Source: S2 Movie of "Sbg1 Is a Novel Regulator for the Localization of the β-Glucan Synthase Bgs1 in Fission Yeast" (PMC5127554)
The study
The authors ask what Sbg1, a small, previously uncharacterized protein with a SKN1 domain, does in cytokinesis and cell-wall formation in Schizosaccharomyces pombe. They delete or deplete it and follow the contractile ring, the septum and glucan synthases.

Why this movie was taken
It is part of the description of the deletion. Spores lacking sbg1 (sbg1Δ) were dissected from tetrads and germinated on rich agar (YE5S) with 1.2 M sorbitol, an osmotic support. Imaging began 24 h after dissection. The cells carry Rlc1-tdTomato (tagged myosin regulatory light chain), a contractile-ring marker. Left panel: greyscale fluorescence, presumably Rlc1-tdTomato, the only marker in the caption; the panel itself has no channel label. Right panel: transmitted light, showing cell outlines. One frame every 10 min; the clock (h:min) runs from 00:00 to 10:20. No wild-type control is mentioned for this movie, and no scale bar is visible in the frames supplied.

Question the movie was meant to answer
With sorbitol in the medium, how do sbg1Δ cells grow and divide, and what happens to their shape, integrity and ring-marker signal over time?

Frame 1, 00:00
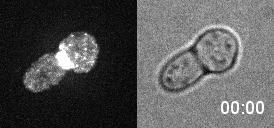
The system is a germinated fission yeast spore trying to divide without Sbg1. The rounder compartment is probably the former spore body and the elongated one its outgrowth. Normally, myosin-II, including its light chain Rlc1, gathers with actin into a thin equatorial ring. As the ring constricts, membrane-bound glucan synthases build a septum behind it; in wild-type cells this takes well under an hour, then the ring disassembles and the daughters separate. Turgor constantly pushes on the wall, so weak wall or septum can burst the cell; sorbitol lowers that load. The movie therefore asks what cells lacking Sbg1 can still do once osmotic stress is eased.

At the start, the two compartments remain joined at a pinched neck, where Rlc1 forms a broad, saturated mass rather than a narrow ring. This could be a collapsed or stalled ring, or myosin that was never cleared; one frame cannot decide, nor show whether the septum is closed. The rounder compartment also carries more Rlc1 spots than its partner, perhaps cortical clusters. Both outlines are smooth and unbroken, so the cells look intact. Wild-type spores would typically yield many cells within 24 h, so this pair suggests severely delayed proliferation.

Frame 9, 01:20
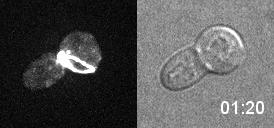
The rounder compartment draws its myosin into a closed Rlc1 loop instead of finishing and clearing the old division site. Over the first 40 minutes, Rlc1 strands spread from the neck along its cortex on both sides. At 00:50 discrete spots stand out in both compartments; the elongated partner loses them within ten minutes and builds no ring, while the rounder compartment's spots fade as strands thicken. By 01:20 the rounder compartment holds the loop, tilted and joined at one end to the neck mass.

This fits myosin clusters and actin-myosin strands coalescing, as in normal ring assembly. The spots could mark another mitotic entry, but in the partner they last a single time point, during a focus shift, and no nuclear marker reports mitosis.

Loop formation therefore does not strictly require Sbg1; the tilt may come from the round shape or from anchoring to the neck mass. That mass is not simply a static leftover, since strands emerge from it. The rounder compartment does not clearly enlarge yet, both outlines stay intact, and no septum or furrow follows the loop.

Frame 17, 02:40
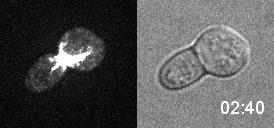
The rounder compartment fails to turn its myosin loop into a stable, constricting ring. By 01:30 the loop has given way to a thick band along the neck and adjacent cortex, which lengthens by 01:40-02:00 into an arc hugging the cortex. A loop reappears at 02:10, then loses its clear form as branches appear, leaving a thick Rlc1 bar and short spikes around the neck mass at 02:40. With no furrow or septum across the compartment, this looks like sliding, collapse and reassembly rather than division.

Myosin probably keeps pulling strands together while the ring lacks firm anchorage. In other fission yeast work, rings slide when the septum-building glucan synthase Bgs1 is defective, and rings in cells lacking Sbg1 unravel and slide (PMC5066963), so a similar fault is plausible here; the round shape could also favour sliding.

The elongated partner is now involved too, with strands reaching into it from the neck from about 01:40. Both compartments remain intact and the rounder one is at most slightly larger, so there is neither division nor much growth.

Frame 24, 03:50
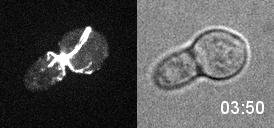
The rounder compartment makes further attempts at a division structure, again ones that grow out of the neck mass instead of forming as a free equatorial ring. At 02:50-03:00 a long Rlc1 strand reaches from that mass nearly to the far cortex, but by 03:10 only short, splayed strands remain. By 03:20 strands also run well into the elongated partner, and at 03:30 it holds scattered spots. At 03:40 a long strand crosses the rounder compartment and hooks back along the far cortex, while a second follows the opposite cortex. Ten minutes later the first has compacted into a thick bar from neck to cortex.

Myosin probably zips actin strands into bundles here, so contractile assembly works but its geometry does not. The bar could be a tilted ring seen edge-on or a collapsed bundle. The partner's strands stay mostly near the neck, forming no ring. No septum or furrow follows the bar yet. Both walls hold while the rounder compartment widens by nearly a tenth, so growth goes on without division.

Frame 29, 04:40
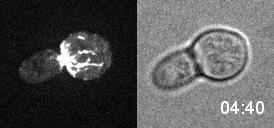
The rounder compartment loses this division structure too: its Rlc1 collapses back toward the neck instead of constricting across the cell. At 04:00 the bar is straight and thick, and the strand on the opposite cortex hooks inward. By 04:10 the bar has frayed into a broad mesh continuous with a curved strand around an open centre, which favours my earlier reading of a tilted, incomplete ring. Within another ten minutes most of it lies against the neck-side cortex, leaving scattered fragments. By 04:30, and still at 04:40, strands extend from there toward the far end, roughly lengthwise rather than around a division plane.

Probably the bundles are poorly anchored, so tension drags them over the membrane; disassembly and reassembly between frames could contribute. The elongated partner loses its strands by about 04:10, keeping only diffuse signal, so the activity is now largely one-sided. No new septum or furrow appears, and both walls hold without clear swelling.

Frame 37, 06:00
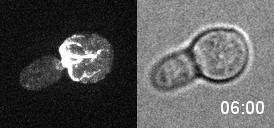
The rounder compartment keeps rebuilding its actomyosin faster than it can organise it, so Rlc1 becomes an extensive branched cortical network rather than a ring. At 04:50 strands close into a small loop to one side, too far off-centre to split the compartment. By 05:20 they have become thick curved bundles, and at 05:30 these line the neck-side cortex, with a thinner incomplete loop beyond. At 05:50 a T-shaped junction spans the cell, and by 06:00 this too has remodelled into strands fanning from the neck side.

The compact neck mass has largely spread along the rounder compartment's cortex, and the Rlc1 signal bridging the neck has narrowed to roughly half its starting width. The old site may be closing slowly, or myosin may simply be leaving it; the outer waist has not visibly narrowed. The partner stays dim and free of strong strands, though part of its dimness comes from being thinner.

In other fission yeast work, a cytokinesis checkpoint helps cells with a weakened Sbg1 survive (PMC5066963); something similar might sustain this activity. No new septum or furrow appears, and both walls hold while the rounder compartment widens by some 7%.

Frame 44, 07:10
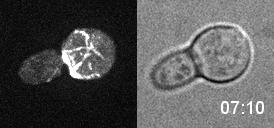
The rounder compartment can still gather and tighten its myosin, but does so off-centre and without dividing. At 06:10 one thick Rlc1 bundle runs from the neck side across the cell and hooks along the far cortex, while another follows the opposite cortex. They hold for about ten minutes, then by 06:40 most Rlc1 is massed on the neck-side cortex. By 06:50 a closed loop encircles only a side region of the compartment, and ten minutes later it is a dense patch with a small hole. At 07:10 that patch has given way to strands meeting at a star-shaped junction.

The shrinking loop suggests contraction, though sideways collapse would look similar. Probably tension gathers poorly anchored bundles, while turnover releases myosin into new strands, so no bundle stays long enough to guide a septum.

No furrow or new septum appears. The rounder compartment swells slightly, so growth continues behind an intact wall; its partner shows only a faint cortical strand by 07:10.

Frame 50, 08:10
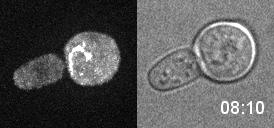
The rounder compartment builds its most ring-like structure for some time, then loses it again. At 07:20 its Rlc1 forms several loops, and by 07:30 much of it is bunched at the neck with one strand reaching the far cortex. That strand thickens, and by 07:50 two nearly parallel bundles meet at both ends, largely free of the neck mass, probably an oblique ring seen almost edge-on. Within ten minutes they merge into a bar with a small loop and spur, and by 08:10 only a hooked remnant remains.

Anchorage again seems the likely weak point: the bundles straighten as if under tension, but no furrow or septum stabilises them. Diffuse signal jumps between 08:00 and 08:10 in both compartments, including the partner that had no bundles to lose, and the focus changes at the same moment. Much of the jump is therefore probably imaging rather than Rlc1 released from the bundles, although the loss of the bundles themselves is clear.

The compartments stay joined at an unchanged waist, but the Rlc1 signal bridging it is now less than half its starting width. The rounder one has also become about 30% wider than at the start, roughly doubling its volume if it is a sphere. Retained signal and smooth outlines argue against lysis.

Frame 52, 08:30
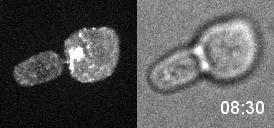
The rounder compartment gathers its leftover myosin back into one clump beside the neck, while its round outline begins to distort. The hooked Rlc1 remnant shortens by 08:20 into a thick bar angled inward from the neck. By 08:30 this is a compact mass with a short tail along the neck-side cortex. Tension probably draws the poorly anchored bundles together, as in earlier collapses. Small Rlc1 spots also appear along the cortex away from the neck, possibly clusters that could seed another attempt, or fragments of the old network.

The far side now bulges outward in both channels, although defocus exaggerates the transmitted-light edge. This could be renewed polarised growth or local yielding of a weak wall; retained signal argues against lysis.

The compartments remain joined at a broad waist, and a refractile bar now shows across it, probably old cross-wall brought out by the focus change. Only a thin Rlc1 projection enters the dark gap between them, hinting at a small remaining pore or myosin trapped in wall material. No new furrow or septum crosses either compartment.

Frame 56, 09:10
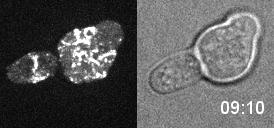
Both compartments now launch a fresh round of actomyosin assembly, after the rounder one has cleared most of its old network and resumed polarised growth. Its neck-side Rlc1 clump shrinks until 08:50 while most cortical spots fade, so those spots were probably not the direct seeds of a new attempt. By 09:00 new spots and short strands appear in both compartments; by 09:10 they have thickened into a disordered mesh in the rounder one and a strand across the middle of its partner, the partner's first ring-like structure. Diffuse signal drops as this happens, fitting recruitment from the cytoplasm.

Such near-synchrony suggests mitotic entry, through shared cytoplasm or matched cell cycles, though no nuclear marker confirms it.

The far-side bulge is now a distinct rounded lobe, favouring tip growth over passive wall yielding. It stays almost free of Rlc1 strands; in wild-type cells, Pom1 helps keep division machinery away from tips, and similar exclusion may operate here. Neither compartment shows a furrow or new septum, and both still look intact.

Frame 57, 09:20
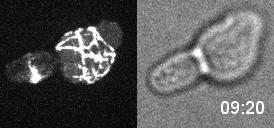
Myosin in both compartments condenses within ten minutes, but into two different geometries. In the rounder compartment, the spots and ragged mesh zip into thick, straight Rlc1 bundles joined in a polygonal net, the look of a network under tension. Myosin probably pulls neighbouring actin strands together across a broad, wide cortex, so tension is shared among many junctions and has not yet settled into one ring. The net stops sharply at the base of the new lobe, which keeps only diffuse signal and strengthens the case for tip exclusion.

The elongated partner's mid-cell strand instead collapses toward one side, leaving a dense wedge with a thin tail. A one-sided, poorly anchored ring or bundle would do this, and no furrow accompanies it.

The refractile bar shows again across the neck as the focus shifts back, so it is a lasting structure, probably cross-wall. Only faint Rlc1 signal still crosses there. The two cytoplasms are probably sealed or nearly so, although falling diffuse signal makes any thin bridge harder to see. Neither compartment shows lysis.

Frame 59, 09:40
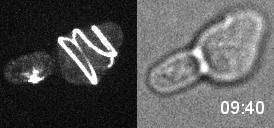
Myosin in the rounder compartment resolves its net into a few long, thick cables, so the net was an intermediate on the way to larger bundles. By 09:30 most small meshes are gone and paired Rlc1 strands lie side by side. Ten minutes later many pairs have fused, cross-links have been lost or thinned, and a zigzag cable runs back and forth across the cell. Myosin probably zips neighbouring actin bundles together and pulls out slack, while weaker links break or disassemble.

The main cables now run mostly across the lengthened cell, with one at the lobe's base, so bundling and rough orientation work. What fails is convergence on one plane: this could be a loose spiral or two linked oblique rings, which a flattened view cannot separate. Renewed elongation may help align them.

The partner's Rlc1 contracts into a one-sided, star-shaped clump. Neither compartment shows a furrow or new septum, and both remain intact.

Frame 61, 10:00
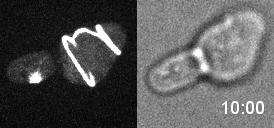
Myosin in the rounder compartment now sorts its zigzag into two separate groups of cables, most clearly by zipping at the lobe's base. There, two Rlc1 strands meeting at one side of the cortex close progressively across the cell, fusing by 10:00 into one thick bar with a short fork. Nearer the neck, a thin strand thickens by 09:50 to complete a narrow loop, favouring linked oblique rings over a spiral. At 10:00 the middle of that strand is not visible and only two facing stubs remain, while its sister strand stays strong. Rupture under tension or local disassembly would do this, but the focus also shifts at this time point, so that face of the cell may simply have left the imaged depth.

An arc along one side still links the cables, so they have not converged on one plane. A small notch at the lobe's shoulder, near one end of the bar, could be local wall deposition or just the lobe's edge; no septum crosses the cell.

The partner's Rlc1 compacts into a dense lateral clump. Both compartments remain intact.

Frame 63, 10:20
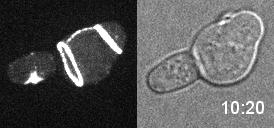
Myosin in the rounder compartment finishes its sorting into two distinct rings, but the ring nearer the neck slips instead of dividing the cell. By 10:10 both sides of that ring are visible again, closing a narrow loop; either a gap was quickly repaired or the strand had only dropped out of view at 10:00. The ring then moves steadily toward the neck and shortens end to end by about a sixth in 20 minutes. Sliding down a tapering cell end probably relieves its tension without any membrane ingression, as expected of a poorly anchored ring. The bar at the lobe's base, probably a ring seen edge-on, stays put and keeps its length, while the arc linking the two thins as if being stretched or dismantled.

A small nub now protrudes from the lobe's shoulder, beside one end of that bar; misplaced wall material or a minor local failure could explain it. The partner keeps its lateral clump, and no Rlc1 bridge is visible across the neck any more.

After more than ten hours, this sbg1Δ pair has grown and repeatedly assembled rings without any of them visibly dividing a compartment, yet neither compartment has lysed in sorbitol.

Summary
In fission yeast, myosin-II and actin form an equatorial ring whose constriction is coupled to glucan synthases building a septum. In this sbg1Δ pair, myosin assembles repeatedly but no new ring visibly divides a compartment. At 00:00 Rlc1 is massed at the neck between a rounder and an elongated compartment. From about 01:20 the rounder one builds loops, bars and branched networks (03:50, 06:00, 07:50). Each slides, collapses or remodels toward the neck or cortex without a furrow, probably because bundles are poorly anchored. Meanwhile it widens by about 30%, roughly doubling its volume if spherical, and the Rlc1 signal bridging the old neck narrows.

By 08:10 most Rlc1 structures have dispersed. A lobe then grows from the far side (08:30-09:10), and both compartments start fresh assembly around 09:00. Rlc1 in the rounder one condenses into a net (09:20), cables (09:40) and two linked rings (10:20), the neck-side one sliding. The partner's strand collapses into a lateral clump. Neither compartment lyses.

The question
The movie answers partly. In sorbitol, this sbg1Δ pair survives over ten hours and grows, mostly by rounding and swelling, then through a lobe (00:00, 08:10, 10:20). The two compartments present at the start remain two and stay joined, although loss of the Rlc1 bridge and a refractile bar suggest that their old site is sealed or nearly so by 09:30. Rlc1 still assembles into rings and cables, but these are misplaced, unstable or doubled (03:50, 09:20, 10:20), so Sbg1 is not strictly required for ring assembly. This matches other work in which sbg1Δ rings unravel and slide, and sorbitol does not restore colony growth (PMC5066963). Both outlines stay intact, although the small shoulder nub at 10:20 is unexplained. Survival here does not show that sorbitol prevents lysis: in the paper's other movies without sorbitol in the caption, one sbg1Δ cell lyses within three hours but two pairs last about ten. This movie has no wild-type, septum or nuclear marker, so it cannot show why rings fail.

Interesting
1. Polarised growth resumes as the long-lived myosin network disperses (08:10-09:10). Known inhibition of polarity signalling (MOR) by septation signalling (SIN) could explain this (PMC3224761): a prolonged cytokinetic state may block tip growth. Another sbg1Δ pair, without sorbitol, also clears its rings, bulges, then reassembles. Moderately sure of the order, unsure of the cause. Image Sid2 or Cdc7 with a tip marker such as CRIB, and inhibit SIN early.

2. One compartment sorts a single network into two separate rings (09:20-10:20), while the lobe excludes cables. That other pair also forms spiralling cables that resolve into two rings before collapsing. The wide cortex or several nuclei might set multiple planes, with Pom1 guarding the tip. The two rings are clear; the cause is a guess. Image Mid1, Pom1 and nuclei, and confine cells in narrow channels.

3. Both compartments start assembly together around 09:00, despite unequal activity for hours, when only a thin Rlc1 bridge still joins them. The other pair also starts in both compartments in the same frame. Cytoplasm shared until recently, or matched cell cycles, could explain it; two examples make pure coincidence less likely, but confidence in the cause is low. Photobleach a soluble protein in one compartment, follow spindle poles, and stain the wall with calcofluor.

